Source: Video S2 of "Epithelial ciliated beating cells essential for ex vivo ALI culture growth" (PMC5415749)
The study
The authors take endobronchial forceps biopsies from adult controls, smokers, asthmatic patients and patients with COPD, dissociate the tissue, expand the cells as monolayers and then grow them for 28 days at an air-liquid interface. They record features of the donor, the procedure and the starting sample, and test which are linked to how the culture turns out. Bronchial epithelium contains basal, ciliated, goblet and other less common cells.

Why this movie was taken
It documents cells obtained from a biopsy sample, the starting material for culture. The lab looked at samples by light microscopy just before the cells were detached for monolayer culture, and noted the presence or absence of living ciliated cells. No stain or fluorescent marker is described for this movie. It is a single view with no printed labels, clock or scale bar; it has 55 frames. The donor group, frame interval, magnification and scale are not stated.

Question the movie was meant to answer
What do cells from the biopsy sample look like, and what activity, if any, do they show?

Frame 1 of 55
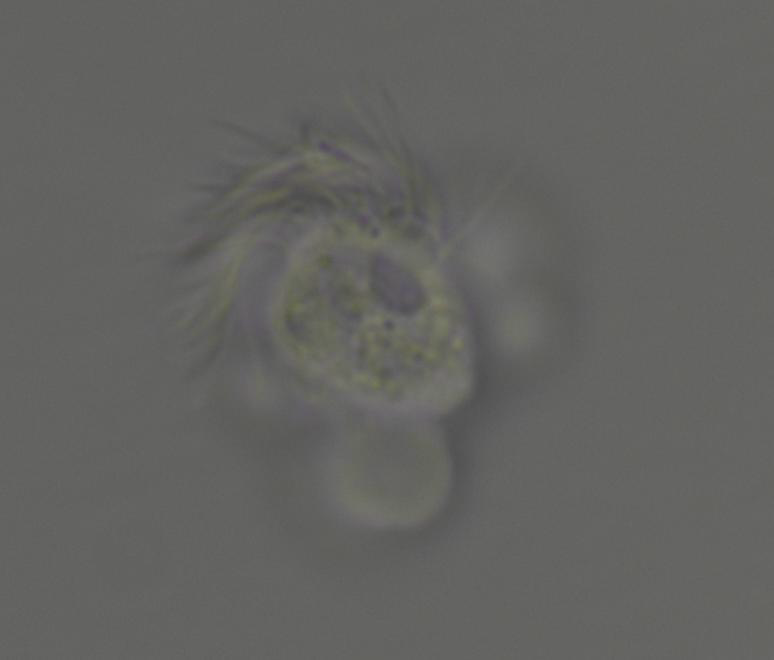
This is a ciliated bronchial epithelial cell, freed from its sheet but still polarised: a tuft of long cilia rises from one face, its former apical surface, and the opposite side is bare. In the intact airway, such cells stand columnar among goblet and basal cells. Each cilium is anchored by a basal body and built on a microtubule axoneme, whose dynein motors burn ATP to slide the doublets and bend the shaft, and coordinated beating carries mucus toward the throat. Ciliated cells are terminally differentiated, so basal cells, not this one, are expected to found the culture; living cilia instead report on the condition of the sample.

Here the cell has rounded up, as expected once junctions and matrix no longer hold it tall. Its cytoplasm is packed with granules, probably mitochondria and other organelles, around a smooth oval body that could be a vacuole or the nucleus. The pale, smooth sphere at the basal side may be a membrane bleb, a sign of stress, or an attached neighbour; other blurred bodies lie out of focus. The cilia are splayed and many curve the same way, which fits a beat caught mid-stroke, but one frame cannot separate beating from passive bending. The coming frames test whether the axonemes are still powered.

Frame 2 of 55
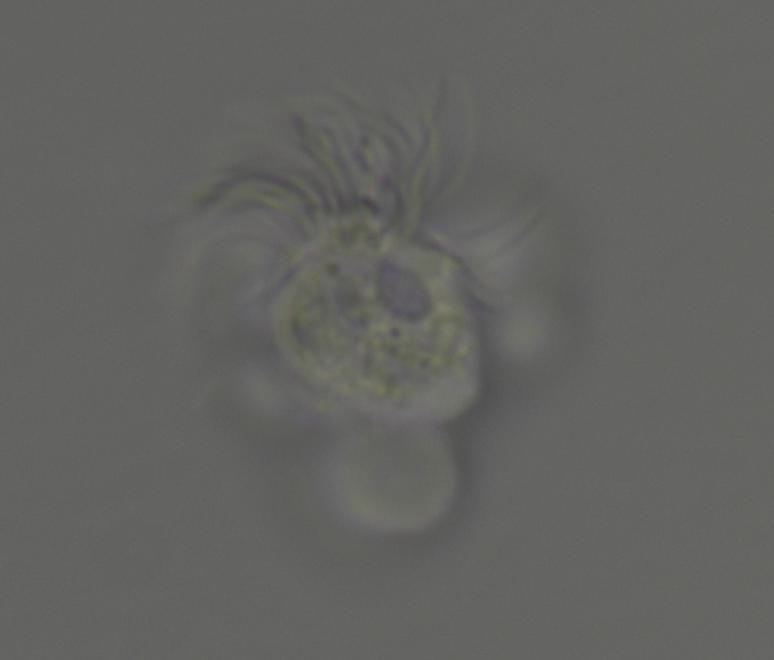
The axonemes appear powered: between these two frames the cilia have changed shape and direction while the cell that anchors them has barely moved. Central cilia that were swept over toward one flank now stand nearly upright with S-shaped bends, those on that flank still arch outward, and others on the opposite shoulder curve down close to the cell surface. A passing current should push the whole tuft one way and carry this loose cell along, so dynein-driven bending is the better explanation, and it implies that ATP is still being made.

Neighbouring cilia hold different bends, which fits a phase lag across the tuft, as in metachronal beating, although the rounded apex would also fan them out. One interval cannot separate power from recovery stroke or give a frequency. The cell body and its attached sphere shift slightly together, probably recoil from the beat or drift; the granular cytoplasm and oval body are otherwise unchanged.

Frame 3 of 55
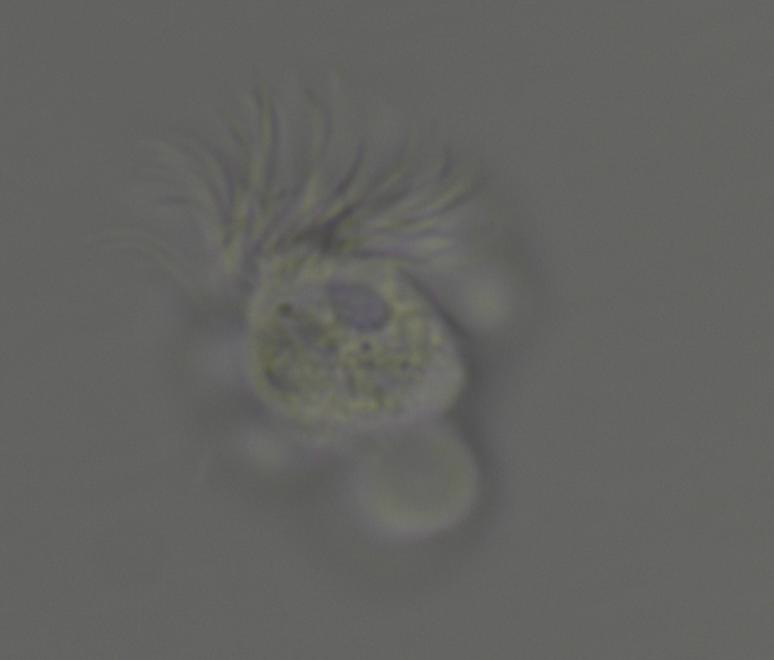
The beating tuft is now turning the whole cell. The apex swings toward one flank while the sphere at the basal side swings the opposite way, a rotation of roughly 20 degrees, which stage drift could not produce. Many cilia have swept toward the other flank, where they fan out fairly straight and low over the apex. The apex thus moves against their sweep, as expected if cilia push fluid one way and an unanchored cell is driven back. In intact epithelium, junctions and matrix would resist that reaction, so the fluid would move instead. A local current could contribute to the turn, but the differently bent cilia still favour active dynein.

The oval body and dark granules keep their spacing, so the cytoplasm turns as one unit without visible rearrangement. The sphere and the blurred bodies beside the cell turn with it, so they are probably attached blebs or neighbouring cells rather than free debris. Stroke phase and frequency remain unresolved.

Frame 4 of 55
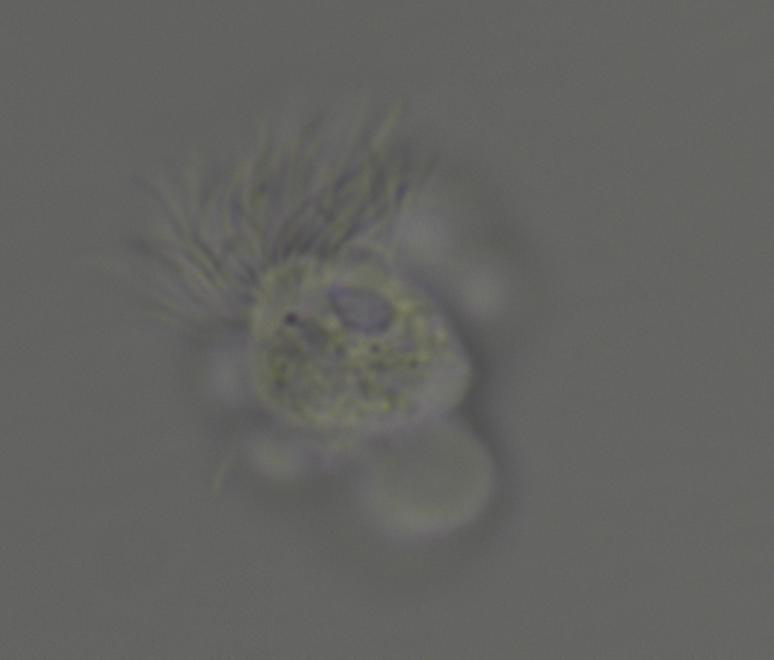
The tuft has begun to come back, as a beat cycle requires. The cilia that lay low over one shoulder of the apex have lifted and straightened; the central ones still lean toward that shoulder, those at the far edge fan toward the opposite flank, and only a few stay low. Shapes that change this much while the cell barely shifts strengthen the case for dynein-driven bending over passive flow. Which sweep is the power stroke is still unknown.

The cell is turned a further 5 degrees in the same sense. At this scale viscosity stops coasting, so the body should follow the forces of the moment and turn back once the sweep reverses. Probably the tuft leaned further, and the body with it, between the two frames, and this frame catches the start of the return; some outside drift could also add to the turn.

The oval body and granules still turn together; their sharper outlines probably reflect a slight tilt or focus change. The fine curved filament beyond the basal side could be a cilium on an attached neighbour, but its base is not resolved.

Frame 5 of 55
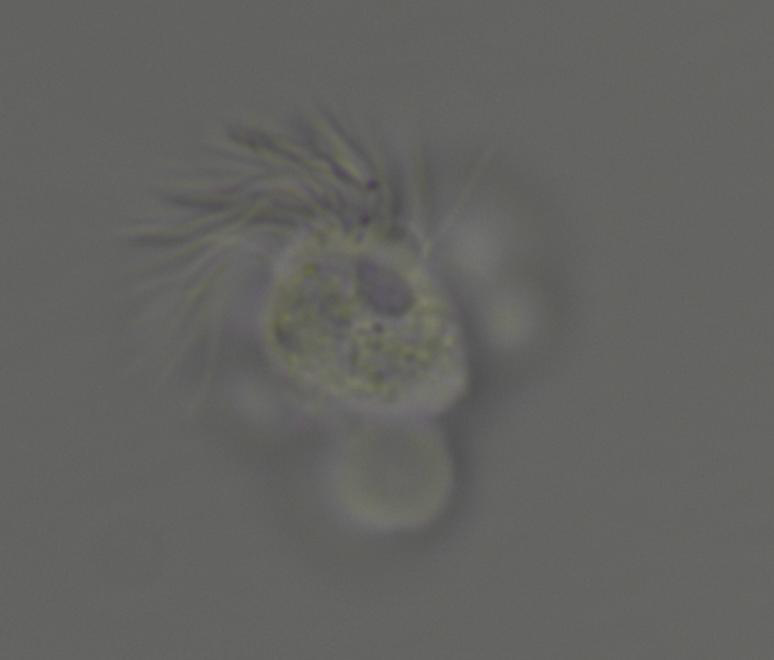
The ciliated cell recoils again, this time apparently reversing its turn. Most cilia have swept over one shoulder of the apex, bending sharply near their bases and trailing alongside the cell, while the apex rotates just over 20 degrees the other way, nearly back to where it began. A current would tend to carry the tuft and apex together, so this supports dynein-driven strokes pushing fluid one way and the unanchored cell the other. It also fits a viscous setting, where the body follows the force of the moment instead of coasting. The full path between frames is unseen, so power and recovery strokes remain unassigned.

Neighbouring cilia curve almost in parallel, whereas a few on the opposite shoulder stand straight, so the tuft is locally coordinated but not uniformly in phase. The oval body turns with the cell, and the sphere swings round in step, so it is still attached. One dark granule near the apical side loses its contrast, probably through tilt or focus, not cytoplasmic change.

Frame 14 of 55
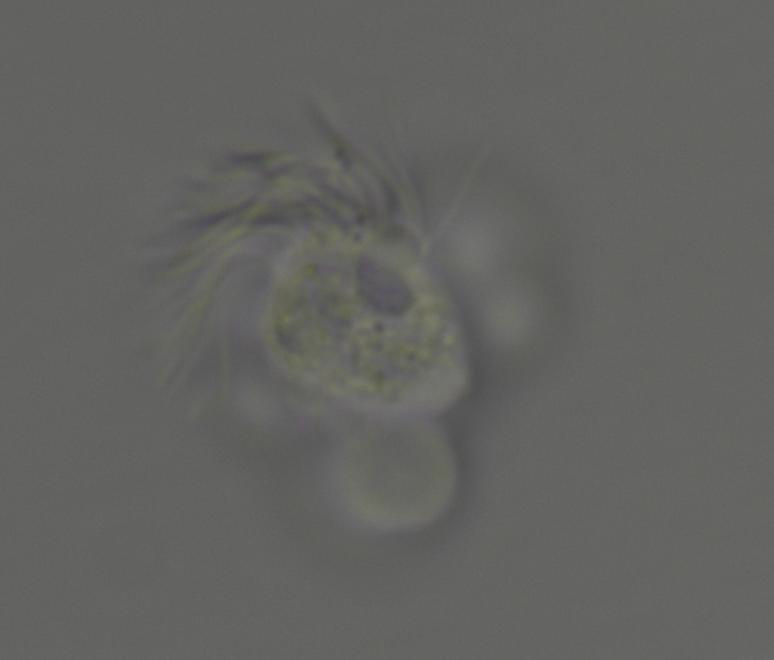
The cilia keep up a regular beat, so after at least two visible repeats the axonemes are still powered and this cell is alive. The pattern recurs about every four frames, although faster beating between frames could be missed. In the latest repeat, cilia folded over the flank away from the oval body rise with curved, trailing tips, sweep across the apex, extend fairly straight, then fold back over the first flank. The straighter return is probably the power stroke and the curved rise the recovery, though the frames are too sparse to be sure.

The apex rocks opposite each sweep, yet the cell ends almost where it was at frame 5. That argues against drift and corrects my "unanchored" reading: an asymmetric beat should propel a free cell, so this one is probably loosely tethered. The dark apical granule disappears and returns with each rocking, supporting tilt. The sphere has not visibly enlarged, and the cytoplasm shows no clear deterioration.

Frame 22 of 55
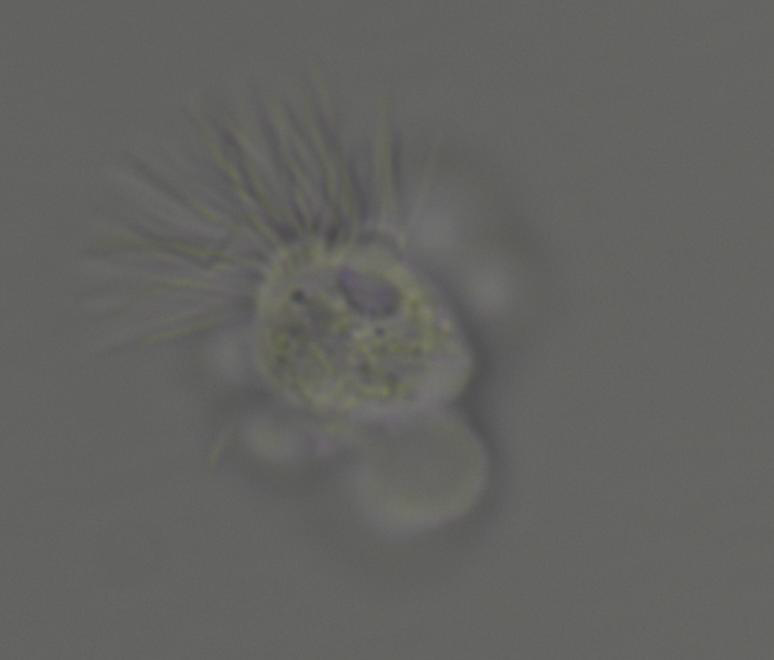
The axonemes are still running the same beat, with no sign of fading, so ATP supply and dynein coordination have held up in this detached cell. In the latest cycle, cilia folded tightly over one flank rise as their bases bend toward the other side and their tips trail, then extend nearly straight on the way back. The bend moving from base to tip supports the earlier assignment of recovery, then power stroke. At four-frame spacing the tuft is caught progressively earlier in its sweep, going from folded to almost straight, so the apparent period is slightly longer than four frames, about 4.4. It has been that long since the first beats, which argues against slowing, although missed cycles would change the count.

The cell rocks against each sweep but no longer swings fully back. At matched stages of the beat it lies roughly 5–8 degrees further round than two or three beats earlier and is slightly displaced, so if it is tethered, the tether gives a little. The sphere's apparent width varies with the rocking, probably from tilt and focus, so there is no evidence of bleb growth, and the granular cytoplasm remains intact.

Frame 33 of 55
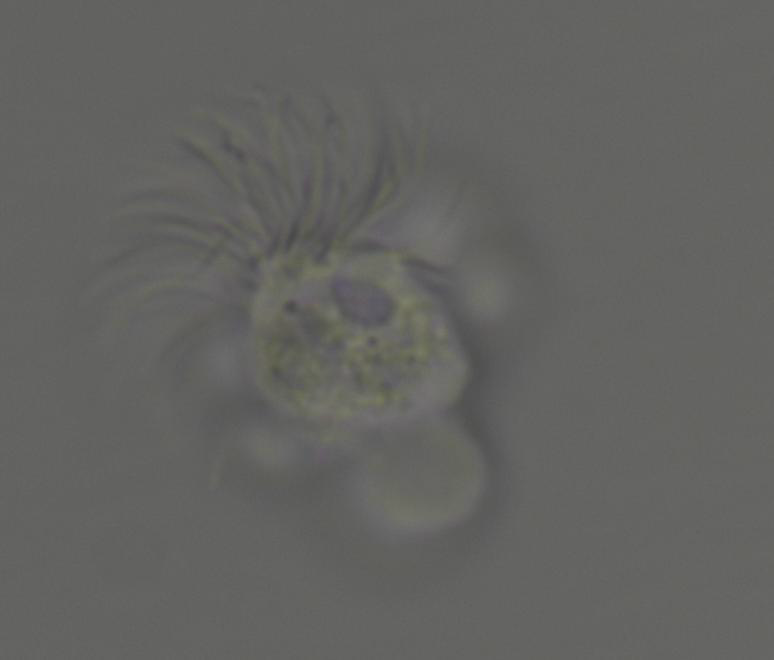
The ciliated cell is still beating with the same stroke and reach, so its dyneins remain supplied with ATP and the tuft shows no sign of failing. Its cilia rise off one flank with trailing tips, lean across the apex from their bases, extend straight on the return and fold down again, supporting the recovery-then-power assignment. As the tuft sweeps back straight, the body swings round by nearly 20 degrees within a single frame interval, whereas the opposite turn during the rise takes about two. The straight sweep is thus probably the quicker one, as in human nasal cilia, whose tips move fastest in the effective stroke (PMC7312665). The tuft still drifts to earlier phases at four-frame spacing, fitting a steady period of about 4.4 frames, if no cycles were missed.

Cilia on the shoulder nearest the oval body run out of step: a few lie low there while the main tuft is only midway up. That suggests a phase lead, a stronger hint of metachronal coordination, though different local orientation is possible.

The cell's slow net turn has almost stopped, so it now mostly rocks in place; its granular cytoplasm, oval body and attached sphere show no lasting change.

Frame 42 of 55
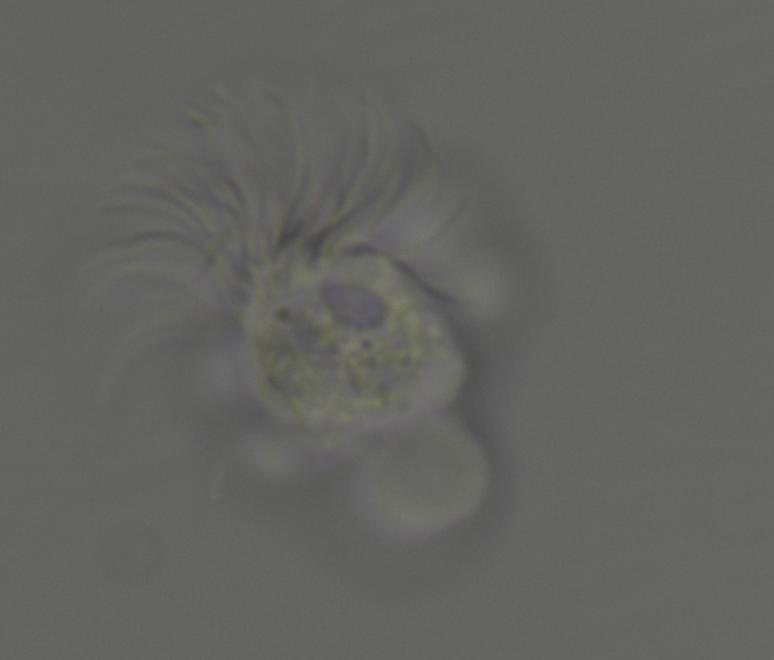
The ciliated cell is still beating steadily, and its cilia reach as far as before, so ATP supply and dynein control show no decline. Nine frames after frame 33 the tuft is back at almost the same fanned, mid-rise posture, close to the 8.7 frames that two beats of about 4.4 predict. This supports a steady period over gradual slowing, although whole missed beats remain possible.

The straight sweep again turns the body back by about 20 degrees in roughly one frame interval, and the body then hardly moves while the tuft arches over the flank. By then the bases already look more upright while the tips trail, so recovery has probably begun there and the power stroke is probably the shorter phase.

A few cilia on the shoulder nearest the oval body again lie low while the main tuft is midway up. Their offset is thus a stable feature of this cell, but a fixed phase lead and a different local orientation would both produce it.

The cell rocks in place, and its sphere, oval body and granular cytoplasm are unchanged, with no sign of bleb growth.

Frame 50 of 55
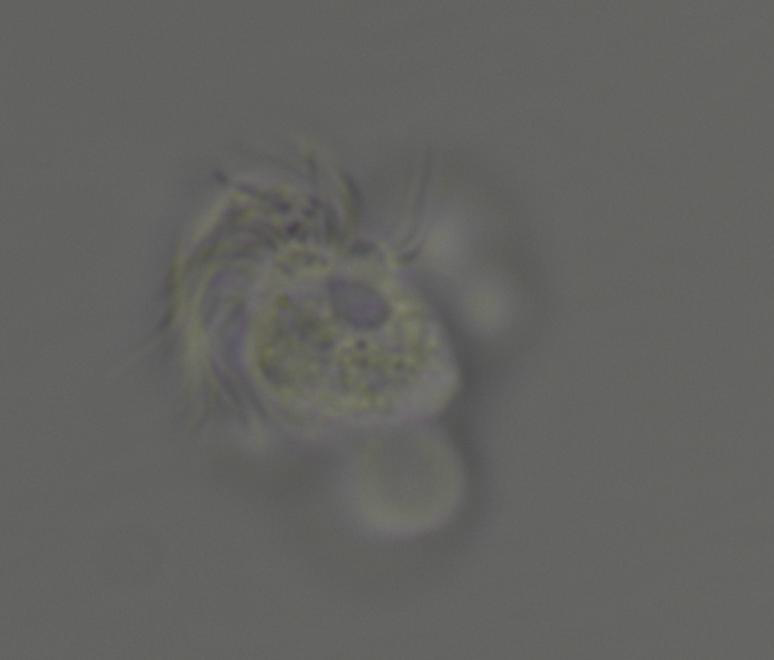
The ciliated cell has held its working state, with cilia reaching as far and body and attached sphere rocking through the same range of about 20 degrees, so this interval gives no sign of ATP running down or of damage from detachment. In the latest cycle the tuft rises in a curve with trailing tips, leans across the apex, straightens as it returns, then folds tightly down the far flank.

The body swings back by about 18 degrees in the single interval when the straight tuft sweeps across, then turns only a few degrees as the cilia fold. Folding therefore seems to drive little fluid, and the power stroke is probably a short part of the beat. Missed beats could even reverse the apparent order, but the trailing tips independently suggest which way the bases are moving.

As the main tuft folds, a few cilia nearest the oval body stand upright with bases hooked the other way, resembling early recovery. That favours a phase lead, as in metachronal beating, although a different local orientation could still contribute.

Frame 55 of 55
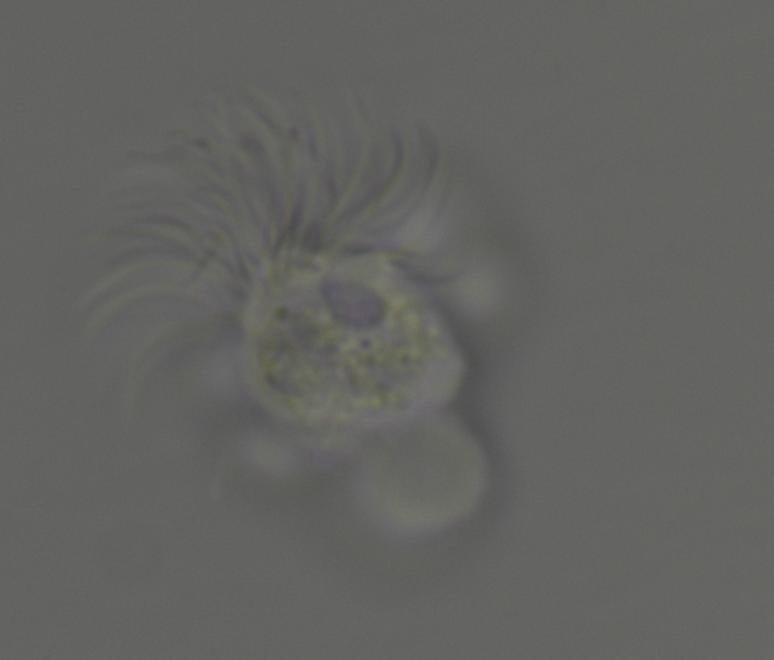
The ciliated cell ends the movie still beating. Its cilia unfold from the flank with trailing tips, lean across the apex, straighten on the return and arch down again, then reach nearly the same fanned, mid-rise posture as four frames earlier, slightly less advanced. That again fits a period a little over four frames, if no beats were missed, and shows no visible loss of dynein drive or ATP supply.

The body's main swing back comes as the tuft straightens; it barely turns during the later arching. Most of the power stroke is therefore probably over by then, and recovery may already be starting at the bases, again in line with a power stroke shorter than the recovery.

The dark granule returns with each rise, and the sphere stays attached without lasting enlargement. This sample thus contained at least one living, motile ciliated cell, but growth of the culture would still depend on basal cells, which the movie does not identify.

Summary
This detached bronchial ciliated cell remains polarised and motile throughout the movie. Cilia on its former apical face beat against the surrounding fluid, and the body rocks in response. Axonemal dyneins, known from other work to slide microtubule doublets using ATP, are the best explanation.

Between frames 1 and 5 the tuft sweeps over and back while the body turns by about 26 degrees and returns, and by frame 14 the pattern has repeated. Cilia folded along one flank (frames 1, 14) rise with trailing tips (frames 42, 55), lean across the apex, straighten on the return (frame 22 shows this best) and fold again. The curved rise is probably recovery and the straighter return the power stroke. The return swings the body back in about one frame interval, a quarter of the beat; the opposite turn takes nearly two, and the body hardly moves while the tuft folds.

The beat recurs every 4.4 frames from start to finish, without slowing or loss of reach. Seconds are unknown, and sparse sampling could hide whole beats. Over roughly the first 23 frames the cell also turns about 10 degrees and shifts by about a tenth of its length, then holds its place. The sphere stays attached and the cytoplasm shows no lasting change.

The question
The movie partly answers the question. For this cell the answer is clear: it is a rounded, granular ciliated cell with a one-sided tuft, a smooth oval inclusion and an attached pale sphere, and it is alive and beating. Frames 1–5 show bending and counter-rotation; frames 14, 22, 33, 42, 50 and 55 show that the beat persists. Repeated changes of ciliary shape argue against passive drift. In the study's companion movie (Video S1), a ciliated cell held in a clump also moves its cilia but its body stays still, which fits recoil of a poorly anchored cell here.

The movie does not show how many cells in the sample were like this, which other cell types were present, the true beat frequency, or whether living ciliated cells relate to culture outcome. Basal cells, the expected founders, are not identified.

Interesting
1. Cilia on the shoulder nearest the oval body are out of step with the main tuft: raised in frames 1 and 14 when it is folded, low in frames 42 and 55 when it is midway up. They reach their low position roughly a quarter of a beat before the main tuft leans fully over. This could be a metachronal phase lead within one cell, or a different basal-body orientation. The offset is fairly certain, its cause is not. High-speed imaging, then basal-foot electron microscopy, could separate them.

2. The cell creeps a little at first, then rocks without net travel although its beat is unchanged. That suggests a loose tether to neighbours, mucus or substrate whose slack is taken up. I am moderately confident; balanced forces are possible. Tracer beads, focusing through the contacts and gentle detachment would test it.

3. The attached sphere shows no lasting growth while beating continues. It could be a stable bleb from dissociation, whose cell can still power its cilia, or a neighbouring cell. Its identity is uncertain. The oval body is smooth and lies toward the apical side, and it looks smaller than the round, textured nucleus visible in the companion movie, so a vacuole or other inclusion may be likelier than the nucleus, if the magnifications match. Membrane and DNA dyes, a permeability dye and longer imaging would settle both.

